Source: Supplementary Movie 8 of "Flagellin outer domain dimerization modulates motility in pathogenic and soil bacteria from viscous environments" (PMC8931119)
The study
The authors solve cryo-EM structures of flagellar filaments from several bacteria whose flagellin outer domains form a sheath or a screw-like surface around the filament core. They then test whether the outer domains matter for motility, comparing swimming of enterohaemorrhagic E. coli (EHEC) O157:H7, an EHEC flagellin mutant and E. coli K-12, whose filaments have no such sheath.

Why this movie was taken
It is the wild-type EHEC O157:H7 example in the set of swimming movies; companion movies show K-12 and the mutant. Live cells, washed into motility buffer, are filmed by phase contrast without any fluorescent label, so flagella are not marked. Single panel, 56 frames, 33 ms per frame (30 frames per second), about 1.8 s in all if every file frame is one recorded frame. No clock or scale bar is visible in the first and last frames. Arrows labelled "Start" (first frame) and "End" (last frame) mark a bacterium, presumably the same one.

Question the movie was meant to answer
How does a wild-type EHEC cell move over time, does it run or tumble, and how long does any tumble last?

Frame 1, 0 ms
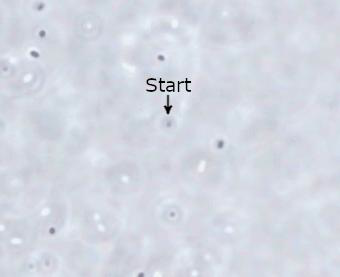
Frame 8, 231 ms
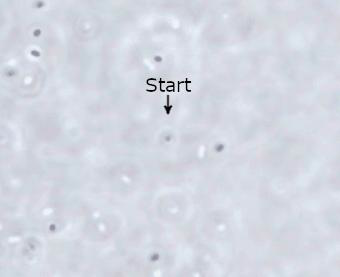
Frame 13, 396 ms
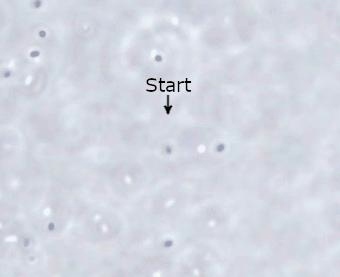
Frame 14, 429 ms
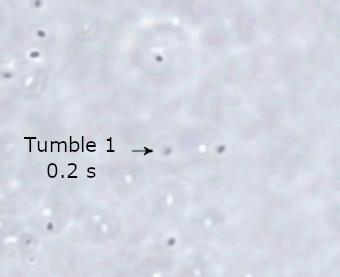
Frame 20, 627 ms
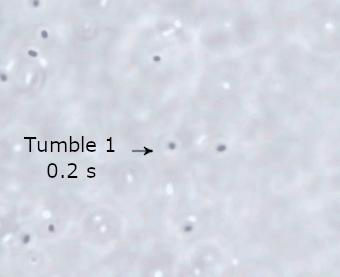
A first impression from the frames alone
A neighbour shuttles at roughly 4 Hz in place, then leaves on a slow, gently curving path. Seen in frames: the cell moves side to side by about a body length, with extremes on one side near 0.1, 0.36 and 0.6 s and on the other near 0.2 and 0.48 s. That is a repeat of roughly 0.25 s. Vertical position barely changes. From about 0.65 s it stops returning and progresses steadily to the movie's end, at roughly half the image speed of the marked cell's first run, with its heading bending gradually to its own right. Established knowledge: E. coli held by a filament turn at a few to about ten hertz, whereas a free tumble should not be periodic. Inference: a filament held at the glass may have been driven round by its motor and then released, or the cell may have alternately formed and lost thrust. The slow departure could mean few working filaments or drag near a wall. The summary noted the shuffle but not its regularity. About two and a half cycles is a weak basis for periodicity.

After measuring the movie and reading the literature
A bacterium rocks in place, then swims away
One unmarked bacterium swings side to side for about two and a half cycles over 0.6 s and then swims slowly away, most likely the end of an ordinary tumble; one cell filmed at 30 frames per second without visible flagella cannot show a steady rhythm or a tether.

Biology first: a peritrichous bacterium whose bundle has come apart is thrown about in place, then leaves on a new heading. The unmarked cell at the upper left probably does this, but its flagella are invisible, so the cause is untested.

What is seen, in one cell: over frames 1-20 it swings about 8 px, one body length, with right-hand extremes at 0.10, 0.36 and 0.59 s and left-hand ones at 0.23 and 0.50 s. It moves at least twice as much per frame as five of five slow neighbours. It then leaves at 1.25-1.5 px per frame, about 0.6 of the marked cell's first run. The departure is not a gradual bend: it is nearly straight, kinks by about 45 degrees near frames 43-46, and defocuses.

The rhythm is weaker than it looks. Neighbours share a slow drift; removing it lowers the autocorrelation score from -0.70/0.49 to -0.63/0.40 or -0.55/0.28, depending on which neighbours define the drift. Random motion reaches the looser level in 1-4% of windows, and this cell was picked by eye among six active windows. Two and a half cycles do not establish a frequency.

The comparison that matters most is mixed. The marked cell's labelled 0.6 s tumble has a similar range (9 px), step (3.0 px) and small net movement, so the size of the target's excursions is ordinary. But that tumble is not periodic (0 of 1) and is spread in two directions, while the target moves nearly along a line. Duration fits the paper: about 0.5 s on average, up to 0.93 s.

The tether reading has no positive support: turn direction alternates, enclosed area is near zero, and contrast does not vary with position. An edge-on orbit, motor reversals and aliasing stay open. Forward-backward thrust is not favoured by body angle, within 30 degrees of the axis in 3 of 12 elongated frames, though that angle is noisy.

In Movie 9 one FF-mutant cell has a weak period near 0.28 s, and 5 of 62 active windows score periodic, three from that cell. K-12 footage is too short to compare.

The paper plots hand-scored tumble durations and shows no tracks. The nearest opened reports are 10 Hz body oscillation in trapped running cells, forward-backward swimming in a mutant-flagellin clone and slow reversals of jammed cells. What is left is one cell's brief rocking: low interest.

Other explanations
1) Filament held at the glass, driven round, released (first reader): about 0.12. For: fixed mean position, abrupt release, near-linear path. Against: no constant rotation sense, near-zero area, no focus change in step with position. Edge-on orbit or a motor-reversing tether not excluded. Needed tests that cannot be run here: labelled filaments, height above glass, hundreds of frames per second.
2) Repeated forward-backward thrust: about 0.12. For: raw mean step 2.1 px/frame in the shuttle exceeds 1.4 in the later run (includes shared drift), near-linear path; known in a K-12 clone. Against: in 12 elongated frames the body lay within 30 degrees of the shuttle axis in 3 and beyond 60 degrees in 5; body angle is noisy because the cell looks almost round (elongation about 1.25).
3) Aliasing of a faster roll (for example 26 or 34 Hz at 30 fps): about 0.1. For: body roll about 10 Hz in trapped cells, free cells may be faster. Against: swing of a whole body length; no contrast loss in fast frames. Exposure time not given, so untestable.
4) Pure Brownian motion or tracking error for the movement: below 0.03. For the rhythm alone, shared drift plus chance is plausible and is included in the best explanation.

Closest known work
Nearest: PMC8931119 (opened, source): prolonged EHEC tumbles. Left over as new: only one cell's 2.5-cycle, near-linear rocking, unproven as a rhythm.
PMC3917375 (opened, passages): trapped E. coli bodies oscillate at about 10 Hz in runs, erratically in tumbles; here an untrapped cell, without net progress.
PMC7522084 (opened, passages): forward-backward swimming and wobbling in E. coli ATCC10798; differs by a flagellin mutation that blocks waveform switching.
PMC7326100 (opened, passages): reversals without motor switching in swarming and jammed bulk-grown cells, about every 2.5 s and taking about 0.5 s; far slower than 0.12 s.
PMC8291660 (opened, passages): tumble as erratic motion in place, about 0.1 s; theory.
PMC5082759 (opened, one passage): tumbling near surfaces under shear; no rocking in the passage read.

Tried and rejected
Repeated or blended frames (none evident). Stage drift (3-4 px slow shared movement; removing it weakens the rhythm, by an amount that depends on which cells define it). Constant rotation sense (absent in the target; a check: turn signs also mixed in the Movie 9 cell). Focus or contrast in step with position (none). First track of the marked cell caught the arrow after frame 37; redone by blob linking, one frame interpolated and a few near the arrow possibly biased. Movie 9 cell checked for identity swaps (two separate cells). Labelled Tumble 2 as a positive comparison for the rhythm (fails).

